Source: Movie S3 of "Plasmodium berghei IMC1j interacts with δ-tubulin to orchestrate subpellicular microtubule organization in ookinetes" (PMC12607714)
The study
The authors study PbIMC1j, a protein of the alveolin (IMC1) family in the rodent malaria parasite Plasmodium berghei. They compare wild-type parasites with a full gene knockout (KO) and a mutant lacking the C-terminal part of the protein (Del, amino acids 272-623 removed, including a predicted coiled-coil segment).

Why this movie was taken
It is the Del example in a set of three (wild type, KO, Del) from the ookinete gliding assay. Ookinetes are the stage that is normally motile in the mosquito midgut. Ookinete cultures were mixed with Matrigel on a slide, sealed, rested 30 min and filmed at 19°C on a confocal microscope. Single greyscale panel, apparently transmitted light; no fluorescent marker is described. The methods give one frame every 20 s for 30 min, but the file holds more distinct frames than that implies and no clock is printed, so the timing is unsure. Scale bar 5 µm. Other cells from the culture may also be in view.

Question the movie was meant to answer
Do ookinetes of this mutant move, and if so how, how fast and how far?

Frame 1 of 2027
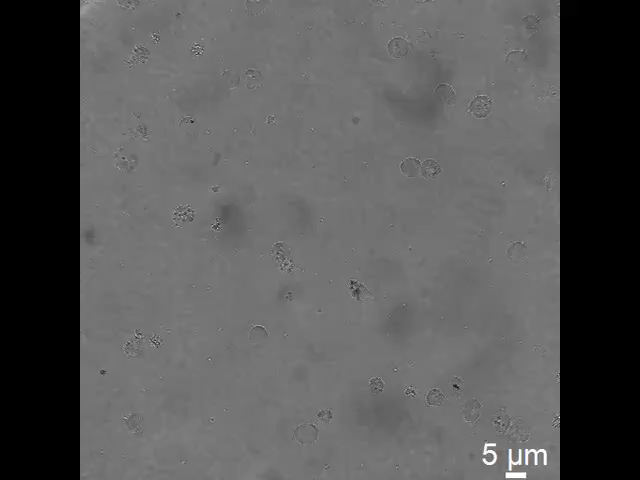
The ookinete is the malaria parasite's motile, banana-shaped zygote, which must glide through the mosquito midgut wall before forming an oocyst. From other work, its pellicle consists of the plasma membrane, the flattened sacs of the inner membrane complex (IMC) and, beneath them, a network of alveolin filaments on subpellicular microtubules. Myosin A, anchored to the IMC, drives short actin filaments rearward; these are coupled to surface adhesins such as CTRP, so the cell moves forward, often in a corkscrew path in Matrigel. Alveolins give this shell its shape and stiffness, and several alveolin mutants make misshapen, slow ookinetes. The assay asks whether parasites whose PbIMC1j lacks its C-terminal part can still glide.

One cell near the middle of the field, about 6–7 µm long, is the best candidate parasite: it tapers to a point at one end and carries dark grains clustered toward the blunt end, probably haemozoin inherited from the female gamete. It looks shorter than a typical 10–12 µm ookinete, which could reflect tilt, incomplete elongation or a mutant shape. The surrounding round cells are probably red cells, some of them ghosts, and unconverted or degenerating sexual stages. A single frame cannot show whether the candidate glides.

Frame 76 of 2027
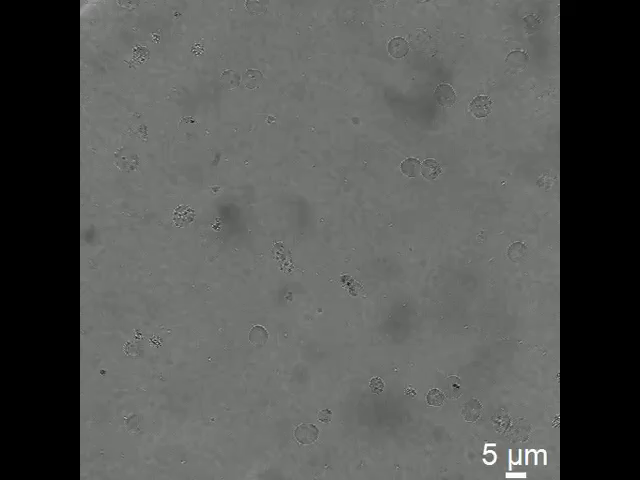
The mutant ookinete glides: the candidate cell advances about 2–2.5 µm, roughly a third of its visible length, blunt end first with the tapered end trailing, while neighbouring cells and debris hold their places. That rules out stage drift and makes flow unlikely, and supports its identity as a live ookinete. Because ookinetes are known to glide apical end first, the leading blunt end is probably apical. Adhesin–actomyosin force can therefore still reach the matrix without the C-terminal part of PbIMC1j.

Progress is uneven: the cell barely shifts at first and covers most of the distance in the second half. Its dark grains also change arrangement and its outline goes from a wedge to a stubby oblong, probably as it rolls about its long axis, as in corkscrew gliding, though tilt, a focus change or compression could contribute. With uncertain timing and no wild type alongside, this step cannot tell us whether gliding is slowed.

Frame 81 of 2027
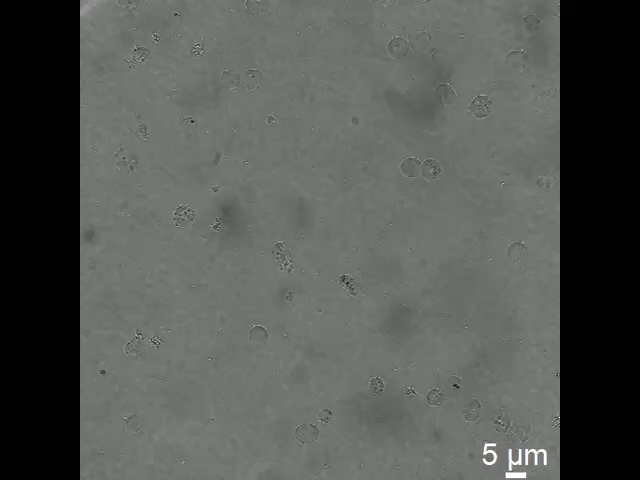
The mutant ookinete keeps gliding. Its blunt, probably apical end and its grains edge forward by about 0.25 µm, close to the limit of what can be read here. This interval is only five frames long, so a step this small matches the brisk pace at which the cell ended the last one, roughly 5 µm per 100 frames, and does not show a stall. Nearby round cells and the elongated granular cell ahead of it hold their positions.

The tapered rear shows again as a fine point, and the dark grains look more evenly spread along the body. Fine detail in stationary cells changes too, so image compression probably accounts for much of this. The stubby outline noted earlier was therefore probably not a lasting shape change, and the case for rolling is weaker than I suggested. What does hold is the cell's polarity: this ookinete keeps its blunt front, tapered rear and heading without the C-terminal part of PbIMC1j.

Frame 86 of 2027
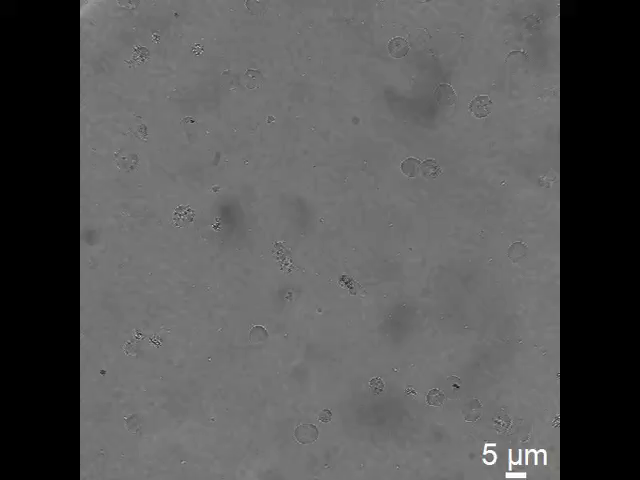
The mutant ookinete probably glides on. Its grains and leading end shift by no more than about 0.25 µm, which is within reading error over so short an interval, so this step alone cannot separate gliding from a pause. Together with the step before, however, the cell has moved about 0.3–0.5 µm in ten frames. That is at least as fast as its average over the first interval, about 3 µm per 100 frames, and the stationary cells around it give no sign of drift. Continuous gliding therefore fits better than a stall, with force still reaching the matrix without the C-terminal part of PbIMC1j.

The dark grains, probably haemozoin, again look concentrated in the front half, with a paler, tapered rear. The more even spread I noted last time was therefore probably not a real redistribution. Outlines of stationary cells change just as abruptly, which points to compression, so the grains give no reliable evidence of rolling here.

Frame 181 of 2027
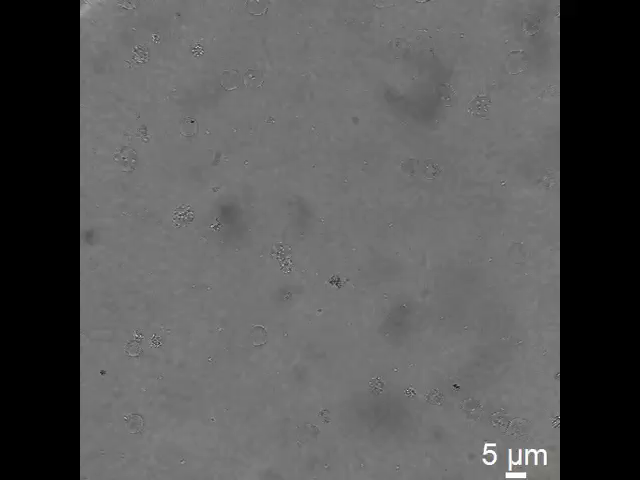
The mutant ookinete glides briskly and then slows. Its grain-filled front advances about 2.5–3 µm toward the elongated granular cell, roughly two thirds of it in the first half of the interval, while its neighbours hold position. Its pace falls from about 4 µm to about 1.5 µm per 100 frames. Gliding without the C-terminal part of PbIMC1j is therefore uneven here. Such fast and slow phases could reflect adhesins repeatedly losing their grip on the matrix, but this is a guess, and without wild type alongside the slowing cannot be blamed on the mutation.

The front also veers from the earlier body axis. The narrow rear is drawn out behind it at first, then becomes hard to see, leaving a compact grain cluster. The ookinete may be tilting or turning through the gel, as a corkscrew glider would. However, stationary cells lose or gain visible rims over the same period, so a focus shift could hide the tail, and real shortening cannot be claimed.

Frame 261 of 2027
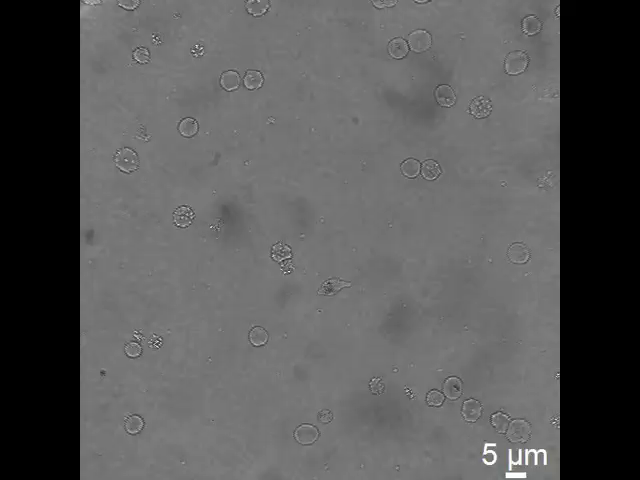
The mutant ookinete glides on at about its average pace so far. Its grain cluster shifts roughly 2–2.3 µm, wide end leading, in small steps, while neighbouring cells hold position. Its track bends by about 40°, away from the elongated granular cell it had been approaching and in the same sense as the last veer, although its body axis turns less. Traction therefore persists, and steering continues, without the C-terminal part of PbIMC1j.

Late in the interval all cells regain crisp rims at once, probably from refocusing or an image refresh, and the whole parasite becomes visible. It is about 8.5–9 µm long, swollen where the pigment lies, with a narrow tail, so its compact look in the last note was not shortening. The front also tapers, so "blunt" was too strong. Ookinetes lacking the alveolin IMC1h also bulge, mostly in their front part (PMC3402405), so a weakened pellicle could explain this shape, but incomplete maturation could too.

The "elongated granular cell" is really two touching cells: a round, crenated one, probably a red cell, and a smaller companion.

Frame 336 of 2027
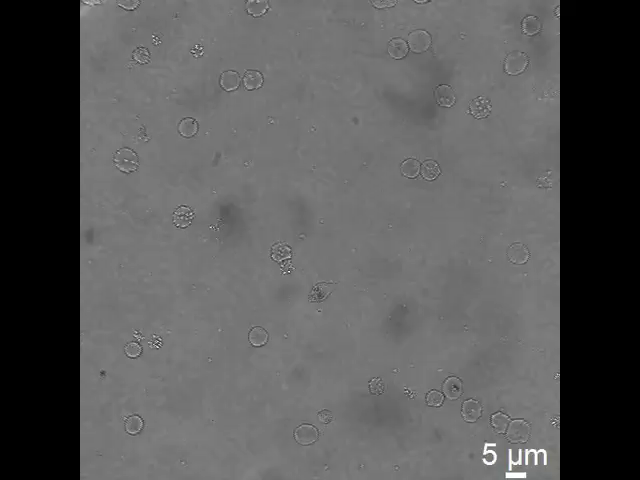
The mutant ookinete now glides fairly steadily. After a slow start it advances about 2.5–3 µm in small, similar steps without a visible stop, while neighbouring cells stay put. Front, grains and tail tip travel similar distances and length stays near 8.5 µm, so the whole cell is translocating, not just extending its front. The motor can therefore sustain traction through this stretch without the C-terminal part of PbIMC1j, which weakens my guess that grip is repeatedly lost.

The path also curves. The ookinete swings its front away from the crenated cell pair it had been approaching, rotating its long axis by roughly 10–15°, while its tail still lies closer to the earlier heading. In other work, the curved, chiral ookinete body gives circular or helical paths, so this could be one arc of such a track, or local steering by the gel. The bulge around the pigment and narrow tail persist, supporting a real body shape; the tail's fainter outline is probably an imaging effect.

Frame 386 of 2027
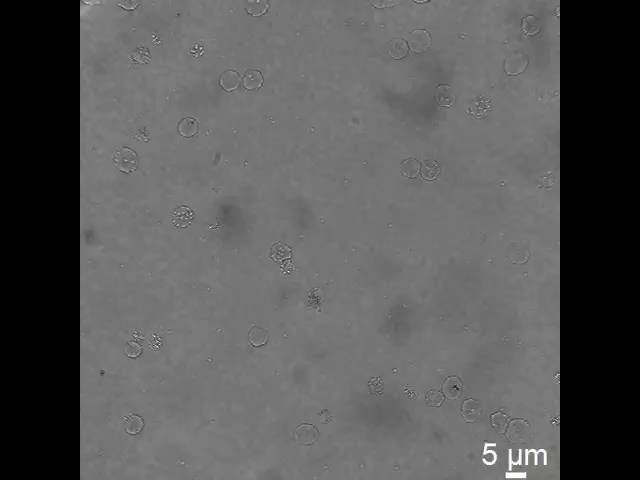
The mutant ookinete keeps gliding and turns further in the same direction as before. Its pigment cluster advances about 1.5–2 µm in small steps, while neighbouring cells and a small particle just ahead stay put, so the cell closes on that particle. This is roughly the same advance per frame as in the last stretch, suggesting that the motor still holds steady traction without the PbIMC1j C-terminus.

The bend away from the crenated pair increases, perhaps by another 20°, though the faint outline makes the axis uncertain. Two successive turns in the same sense favour the arc-like track expected of a curved, chiral glider over a chance deflection by the gel, but one full loop would be better evidence.

The narrow tail fades, leaving a ragged, pigment-filled cluster. Rims of stationary cells also fade, so neither shortening nor rounding up can be claimed; the ookinete tilting out of focus as it turns remains possible.

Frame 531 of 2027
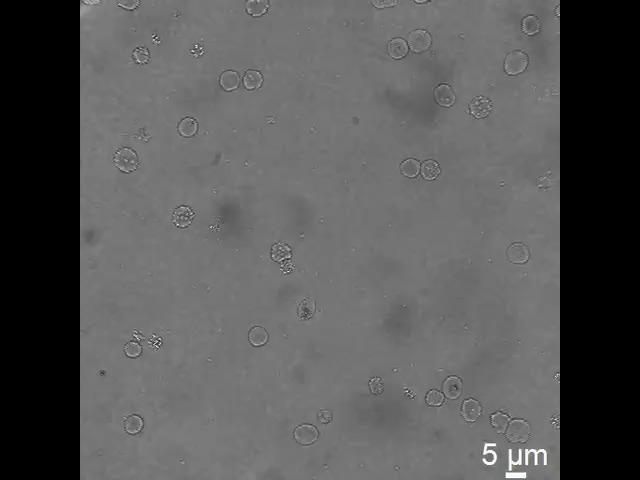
The mutant ookinete keeps gliding but loses pace. Its pigment cluster advances about 3.5 µm, most of it in the first half of the interval, then creeps on by roughly 1 µm, while neighbouring cells hold position. Traction is therefore sustained but uneven without the PbIMC1j C-terminus. One cell cannot show whether this slowing comes from the mutation.

The path bends further in the same sense, and the ookinete now draws away from the crenated pair. This strengthens the case for an arc set by a chiral body, though no loop has closed. The ookinete slips past the small particle it was approaching, which ends up beside its flank, apparently neither pushed nor carried rearward. That particle is probably held in the gel rather than gripped by moving adhesins.

As cell rims sharpen across the field, a broad, pigmented front and narrow rear reappear, so the ragged outline was not rounding up. The body now spans about 7 µm, shorter than before, probably because it is tilted.

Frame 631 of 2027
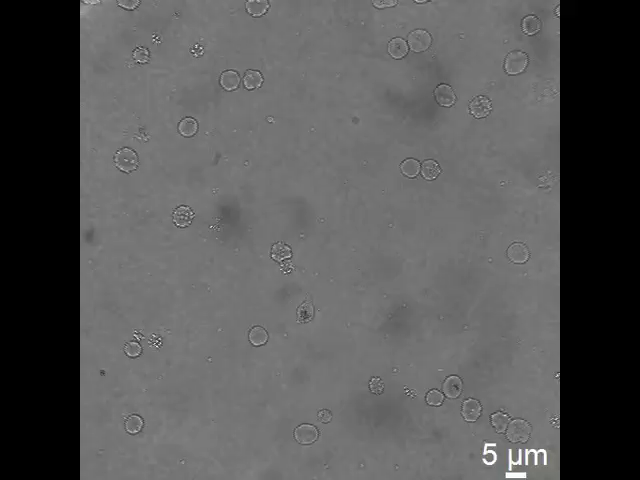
The mutant ookinete has nearly stalled. Its pigmented body creeps about 0.5–1 µm away from the crenated pair, in steps near the limit of what can be read, while its neighbours and the particle beside its flank stay put. The slow creep at the end of the last stretch thus continues and deepens. Steady traction has given way to a long slow phase in this cell, perhaps because few adhesins are engaged or the gel resists locally. The PbIMC1j truncation cannot be singled out.

With so little travel, the arc neither closes nor gains real support, as no further turn is clear.

The ookinete shows its bulge and pointed rear more distinctly, giving a teardrop about 7.5 µm long. Its tail tip is now visible behind where it last seemed to end, so the shorter length I attributed to tilt may partly have been a hidden tail. The recurring swollen middle supports a real body shape, although immaturity remains as plausible as a weakened pellicle.

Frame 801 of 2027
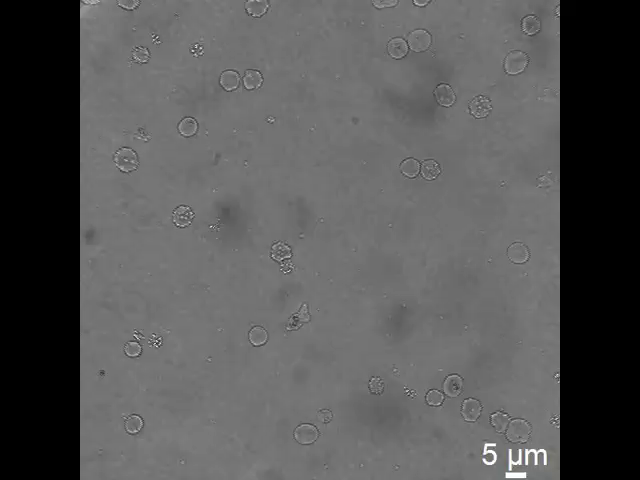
The mutant ookinete works out of its near-stall front first and glides again. At first its tip narrows to a point and reaches forward by about 1.2 µm while the pigment follows by only half as much. The whole cell then advances at a steady pace, giving about 3 µm for front and pigment and about 2 µm for the tail. Neighbouring cells and the particle it passed stay put. The cell is therefore translocating while becoming slightly more drawn out, to about 8 µm.

The front swings toward the smooth round cell. By the end it forms a slim, pigment-filled lobe, joined at a notch to a broad, clear rear. A bump on the flank of that rear stays within about 0.5 µm of one place in the gel while both ends move on by more than 1 µm. That fits a cell easing through a tight spot, although bending or rolling is possible, and a pellicle softened by the PbIMC1j truncation is unproven. Because the pigment now lies ahead of the widest part, the swelling I tied to it is not a fixed bulge.

The turn appears opposite in sense to the earlier bends, which weakens the chiral-arc reading and favours local steering.

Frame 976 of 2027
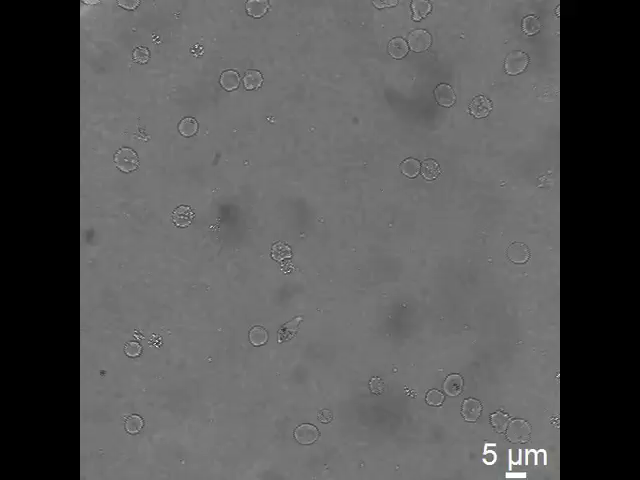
The mutant ookinete glides on, but not evenly: it covers most of its ground in the first half, falls to less than half that pace for about 70 frames, then picks up. Front and tail each advance about 3–3.5 µm while nearby cells hold position and length stays near 8.5 µm. The rear is therefore carried along fully, and the motor still sustains traction without the C-terminal part of PbIMC1j. Early on, the leading tip meets a small bead in the gel and the cell passes over or under it.

The notch disappears early. The ookinete becomes a smooth spindle, then a broad, pigmented front tapering to a thin tail, so the slim front lobe was transient. The body could have been released from a tight spot in the gel, relaxed from a bend, or rolled to show another side. This recovery argues against permanent deformation but does not measure pellicle stiffness.

The long axis turns by no more than about 10° as the rear falls into line behind the front, closing on the smooth round cell without touching it. No loop is evident.

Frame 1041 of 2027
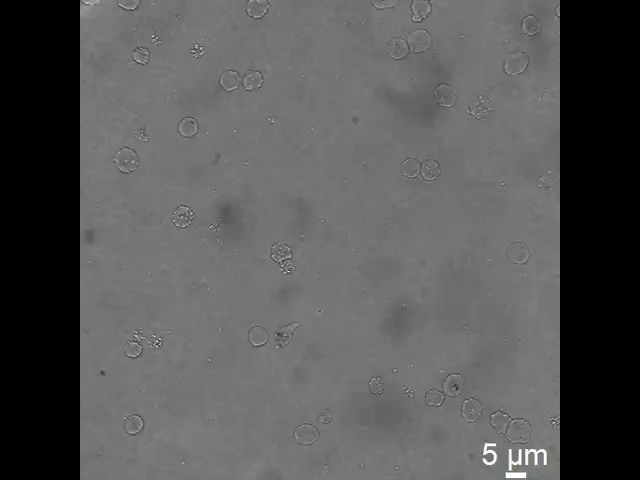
The mutant ookinete glides on at roughly its recent pace per frame, in small steps without a clear stall, so its motor is still sustaining traction. Front and tail each advance about 1.5–2 µm while neighbouring cells stay put, and length holds near 8.5–9 µm, so the whole cell translocates.

Its long axis barely rotates, which leaves the reversed turn without new support. The front has drawn level with the lower edge of the smooth round cell and is passing beside it, leaving a gap of about 1.5–2 µm. The round cell neither shifts nor dents, so there is no sign of contact or of gel pushed aside.

The ookinete keeps a swollen, pigmented front half, a pointed leading tip and a thin tail. This persistence again fits a real body shape, from a weakened pellicle or from incomplete maturation. Its dark grains change texture, but stationary cells change too, so rolling cannot be inferred.

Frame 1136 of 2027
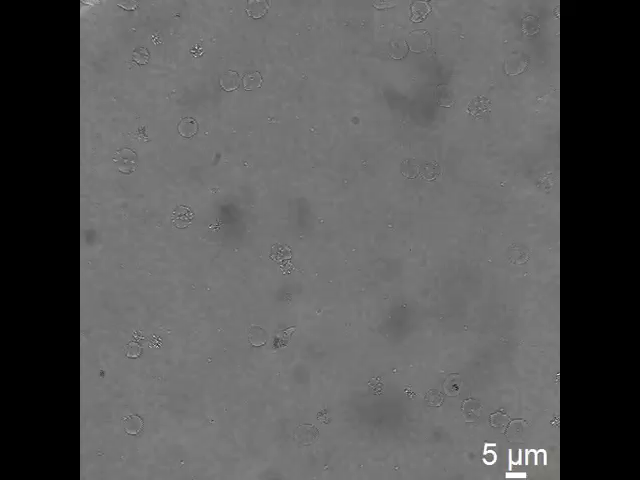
The mutant ookinete slows again and comes close to another stall. Its tail and pigment move forward about 1–1.5 µm, mostly in the first half of the interval, then barely advance, while neighbouring cells hold position. The interval is half as long again as the last one, yet the cell covers no more ground, so the recent steady run was another temporary phase. The motor still transmits some force without the C-terminal part of PbIMC1j, but traction remains intermittent. Sparse adhesin engagement or local gel resistance could explain the slowdown, and a single cell cannot tie it to the mutation.

The heading shows no clear turn, and a gap of about 1.5–2 µm to the smooth round cell remains, so direct contact is unlikely to be what slows it.

The pigment now seems to crowd the leading tip, and the body spans only about 7–7.5 µm. Rims of stationary cells fade at the same time, so a hidden front edge is more likely than true shortening or flow of grains within the cell.

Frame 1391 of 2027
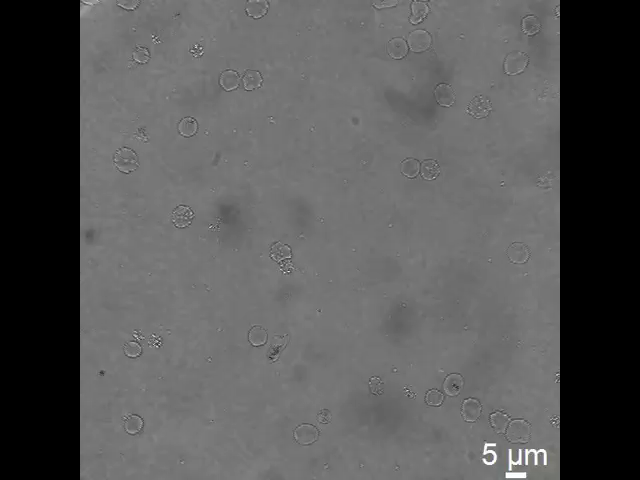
The mutant ookinete nearly stalls, then recovers. For about the first 175 frames its body creeps forward by less than 1 µm, as slowly as in its earlier near-stall. In the remaining third or so it glides about 2 µm, back at the pace of its steady runs. Over the whole interval its front advances about 3–3.5 µm and its tail about 2–2.5 µm while neighbouring cells stay put. Without the PbIMC1j C-terminus traction lapses but can return in full, for reasons one cell cannot reveal.

As it speeds up, the ookinete swings its long axis by about 15–20°, away from the smooth round cell. That restores the sense of its first bends, so the turn toward that cell was a temporary reversal. Chiral curvature with local deflections by the gel could explain this, but so could irregular steering. The round cell neither moves nor dents.

Midway, a pale tip reappears ahead of the pigment and the body spans about 8–8.5 µm, confirming that the earlier shortening was a hidden front edge. By the end the pigment lies along the front half, behind which a paler, broader rear trails.

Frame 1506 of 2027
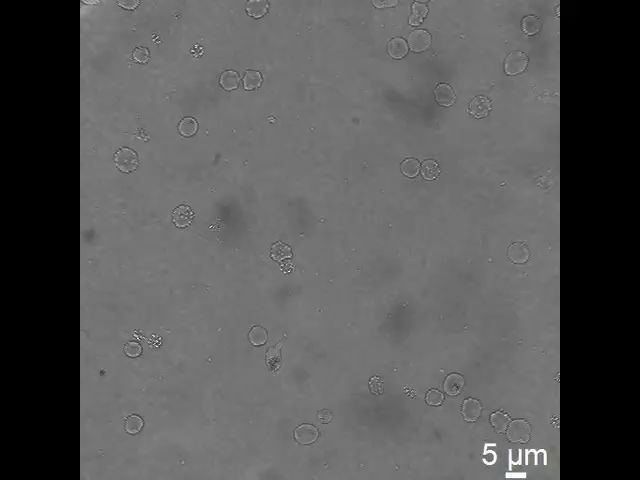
The mutant ookinete keeps up its recovered pace: its front and pigment advance about 2.5–3 µm in small steps, fastest in the first half, while neighbouring cells stay put. Per frame this is more than double the average of the preceding interval and close to its earlier steady runs, so the motor can still recover traction without the PbIMC1j C-terminus.

The long axis swings perhaps another 10–15° away from the smooth round cell, extending the resumed turn, though not enough to settle whether a chiral body or the gel steers it.

The rear first looks broad and notched behind the pigment, then becomes barrel-shaped with a thin tail at one corner, so the deformation is again transient, as expected from bending, rolling or easing through a tight spot. A bead emerges behind the rear. It lay in this same place before the front reached it, so the ookinete has passed over or under a particle held in the gel without dragging it along, and the bead was not shed by the cell. A faint streak seems to run from the tail toward it. This could be a stretched tail or shed membrane and adhesin, since related parasites leave such trails, but it is too weak to be sure of.

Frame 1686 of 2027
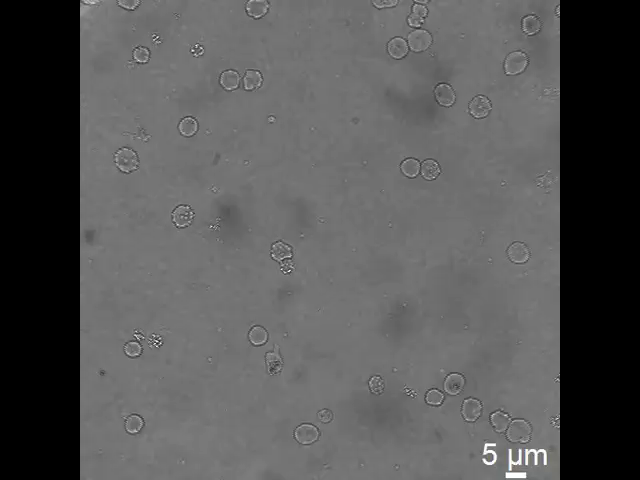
The mutant ookinete nearly stalls again. Its pigment creeps forward only about 0.5–1 µm over a long interval, in steps too small to time reliably, while neighbouring cells stay put. The recovery in the last note was therefore another temporary phase. Without the C-terminal part of PbIMC1j the motor can move the cell, but traction keeps lapsing, and this single cell cannot show why.

The faint streak behind the rear is gone, and the gel-held bead stays in place, about 3 µm behind a short, narrow tail. If the streak was real, a stretched tail may have drawn in or shed material may have faded. The front does not surge as it disappears, so a tether there was probably not the main brake.

The ookinete now looks flask-shaped, about 7–7.5 µm long, with an angular shoulder behind the pigment and its tail more nearly in line with its heading. Rims of stationary cells sharpen meanwhile, so defocus is a poor explanation for this compact form; bending or tilt could produce it, as could a soft or immature pellicle.

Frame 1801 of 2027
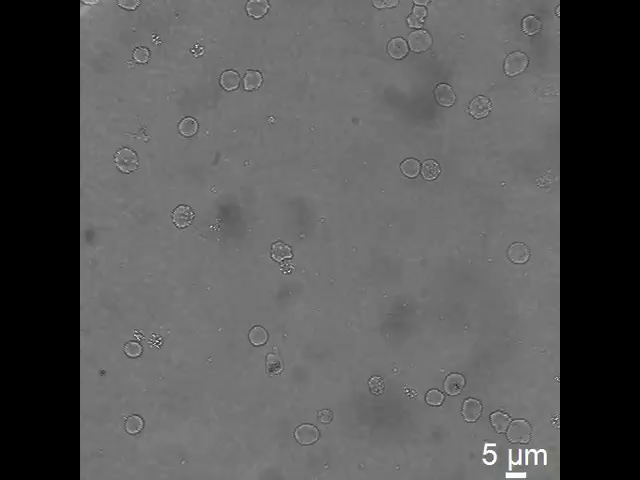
The mutant ookinete has stopped making measurable headway, so the near-stall in the last note has deepened into its firmest pause so far. Its pigmented front stays in place, while the tail tip draws up by at most about 0.5 µm, which is close to the limit of what can be read because the tail's outline also fades. Over a similar number of frames during its last recovery, this cell advanced 2.5–3 µm.

No cell lies close ahead, so a visible obstacle is not what holds it, though the transparent gel still might. Adhesins may have lost their grip or the motor may be idle, and fading vigour late in a sealed slide is also possible. None of these can be tied to the missing PbIMC1j C-terminus.

The ookinete keeps its broad front and thin tail, with the shoulder behind the pigment looking softer. It has not rounded up, so there is no sign that it has died, and earlier pauses reversed.

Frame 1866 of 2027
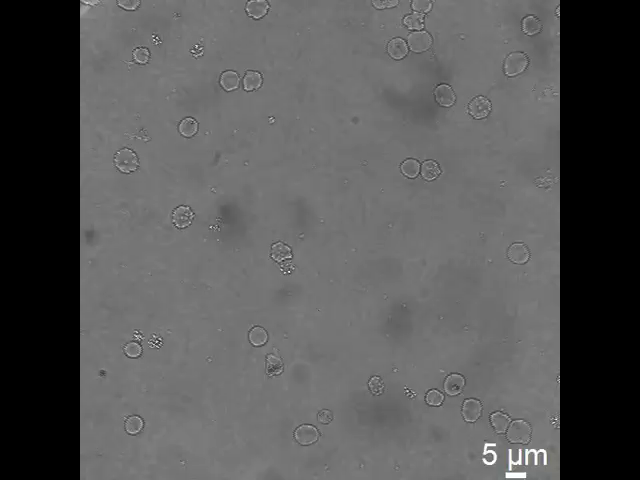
The mutant ookinete stays paused, extending the stall of the last note. Its pigmented front moves by no more than about 0.2 µm once the slight common shift of its neighbours is allowed for, which is below what can be read as gliding. Its heading is also unchanged. So far this pause shows no sign of ending, but traction lost without the PbIMC1j C-terminus, an idle motor, a stiff patch of gel and a tiring cell would all look the same.

The body behind the pigment looks more angular, with the shoulder I had called softer now distinct again, and the tail is only a faint trace. Without travel, this could be slight rolling or bending in place, or a compliant pellicle. Stationary cell rims also change, so tail retraction cannot be claimed. The ookinete remains asymmetric rather than rounded, so there is still no sign of death.

